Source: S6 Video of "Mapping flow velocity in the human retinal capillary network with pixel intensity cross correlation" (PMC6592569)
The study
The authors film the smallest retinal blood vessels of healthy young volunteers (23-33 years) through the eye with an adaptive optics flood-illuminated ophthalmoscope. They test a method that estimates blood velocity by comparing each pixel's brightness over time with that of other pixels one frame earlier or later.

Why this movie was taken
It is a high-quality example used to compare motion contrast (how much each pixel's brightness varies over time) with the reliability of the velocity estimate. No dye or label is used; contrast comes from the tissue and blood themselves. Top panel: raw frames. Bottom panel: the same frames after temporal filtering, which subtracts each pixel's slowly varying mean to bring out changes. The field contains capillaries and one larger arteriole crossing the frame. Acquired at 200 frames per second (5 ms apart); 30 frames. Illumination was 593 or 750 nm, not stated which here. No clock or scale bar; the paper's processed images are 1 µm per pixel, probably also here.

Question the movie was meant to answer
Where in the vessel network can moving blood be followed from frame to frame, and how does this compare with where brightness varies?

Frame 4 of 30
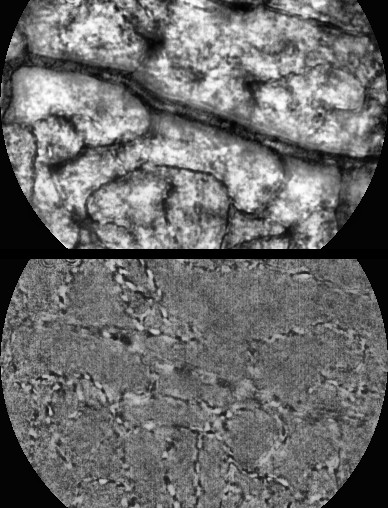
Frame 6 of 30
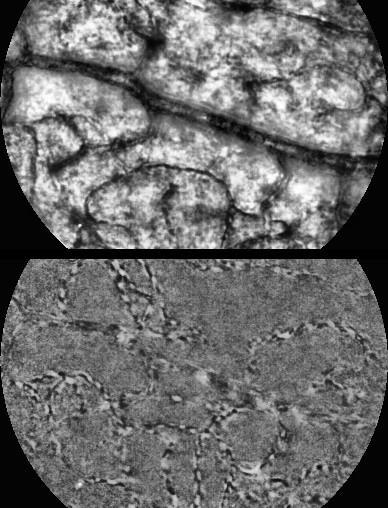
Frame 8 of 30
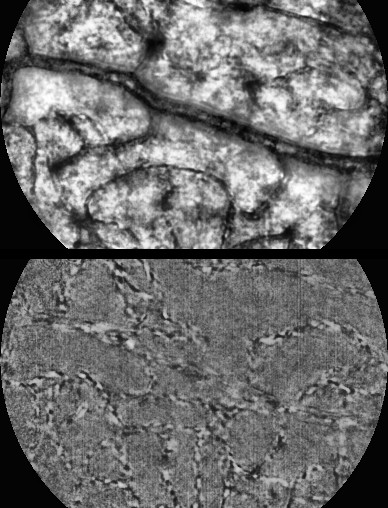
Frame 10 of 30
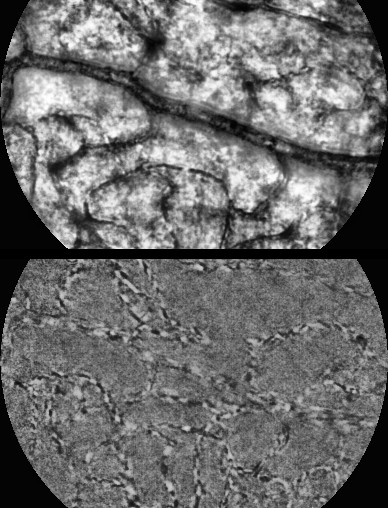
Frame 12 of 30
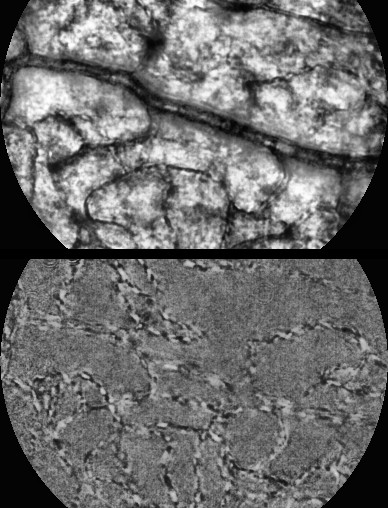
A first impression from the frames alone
Plasma-rich stretches enter both small branches at roughly equal intervals of about 10 frames (about 50 ms). Seen: the upper branch is pale around frames 5, 16-17 and 25-26. The oblique connecting capillary is pale around frames 9-10, 19-20 and 29-30, a few frames later each time. The side branch carries pale stretches around frames 4-5, 12-15 and 24-25. Known: plasma skimming distributes cells unevenly at branches, and a heartbeat is far slower than this. Inference: a shared upstream pattern of cell-poor blood in the arteriole, or an unstable sharing of cells at the branch points, could deliver these packets almost together to both branches. Three passages, judged by eye, cannot prove a rhythm. Subtracting a running mean can also favour certain intervals, so chance or filtering remains a serious alternative.

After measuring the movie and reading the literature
Two branches share one irregular blood-cell pattern
In one 150-millisecond film of a human retina, the same irregular sequence of pale and dark blood seems to pass down one small branch of an arteriole and, 40 milliseconds later, through a capillary fed by a second branch; the regular 50-millisecond rhythm first suggested is not supported.

Blood reaches capillaries as a broken train of cells. The first reader saw pale stretches entering two small branches of one retinal arteriole about every 50 ms, and guessed at a shared pattern upstream. On checking, the rhythm fails but the shared pattern gains support, in one pair of vessels in one movie.

The gaps first. The claim needs repetition, and no other movie shows these vessels. It needs the pattern in the arteriole, and the arteriole's own trace predicts neither branch, though 200 frames per second samples so fast a vessel poorly. It needs the intermediate upper branch to match the side branch, and it does so only weakly (r about 0.5 raw, lag 3; not clear in filtered traces).

What is seen: in raw frames the side branch's brightness sequence reappears in the oblique capillary, which the upper branch feeds, 8 frames (40 ms) later, with r=0.93, both halves of the record agreeing. No other lag exceeds 0.37. Lag 8 wins in 20 of 21 choices of side segment and speed. None of 10,000 randomised traces and none of 400 other vessel paths does as well. All 4 side-branch peaks that could arrive within the movie have a partner; one oblique peak does not. Speeds measured separately predict about 7.7 frames. A pressure wave or a change in illumination would appear near lag zero, where r is 0.10. Packets also pass from upper branch to oblique capillary (r=0.77-0.87), 2 of 2 testable events.

The comparison was found after looking at ten pairs, and my earlier search stopped at lag 6 and missed it. Chance selection remains the main rival.

The rhythm: peaks in the shared train are 7, 5, 7 and 4 frames apart, and the joined 38-frame record has no correlation at 10 frames (-0.02). The movie's filter passes nothing slower than about 10 frames, which can flatter that interval, although raw vessel pixels show some of it too. Single traces are too short to rule a rhythm out: a perfect one at noise level would be detected 14% of the time. One unrelated capillary gave p=0.036.

Plasma gaps and uneven sharing at branches are known, and the source paper says the blood's signature persists along the network. What may be new is one irregular sequence shared by branches on opposite sides of an arteriole. That pale means plasma, and how the pattern forms, are untested. A few seconds at 400 frames per second would settle it.

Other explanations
1) Chance or selection among many pairs, lags and paths: about 22%. For: post hoc, 22 frames, one pair, weak intermediate link, upper-capB (no visible link) reaches 0.63-0.69, p=0.0365. Against: null maxima 0.85 (10,000 surrogates) and 0.74 (400 paths); both halves hold; lag agrees with transit.
2) Different route: the two segments linked by vessels out of view or path misassigned: about 8%. For: oblique joins the upper branch at a dark, probably diving spot, and upper-side link is weak. Against: upper-to-oblique transport 0.77-0.87.
3) True rhythm of about 10 frames: about 3%. For: upper packets 6, 17, 26; capB p=0.036. Against: shared 38-frame train has autocorrelation -0.02 at lag 10. Single-trace tests are weak: power to detect perfectly regular injected packets is 14% at 1 noise SD and 74% at 3.
4) Imaging or filter artefact causing the match: about 2%. Against: raw frames, lag 8, absent at lag 0.

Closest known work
Nearest: PMC6592569 (source; text opened): signature of the blood column persists across the network. Same: a pattern followed along vessels. Left as new: one pattern appearing in two sister branches of an arteriole with the transit delay. PMC3935927 (opened by keyword): human AO-SLO, plasma gaps and erythrocyte aggregates followed from parent into daughters; same kind of packet, but daughters differ and the passages read do not compare their timing. PMC6750893 (keyword): mouse cortex and simulation, alternating cell distribution and negatively correlated daughter velocities, which is a different prediction from a shared pattern. PMC10575526 (keyword): same method family, regular flow punctuated by plasma stretches. PMC6516827 (keyword): mouse retina, flux spread attributed to plasma skimming. Ten searches, none showing sister-branch pattern matching by title or opening; open-access only.

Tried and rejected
My first draft rejected branch coupling because I had searched only lags of -6 to 6 between side and oblique (best 0.13 raw); the match lies at 8. Arteriole as predictor: not found. Side to upper: inconclusive. Other arteriole branches: velocity not reliable. Rhythm injection control: run, low power. Filter test: clear in tissue, weak in S6 vessels, and S5 vessels favoured mode 5. Filtered 147-ms windows reach autocorrelation 0.30 in 23-24% of vessel and 25-26% of tissue windows.

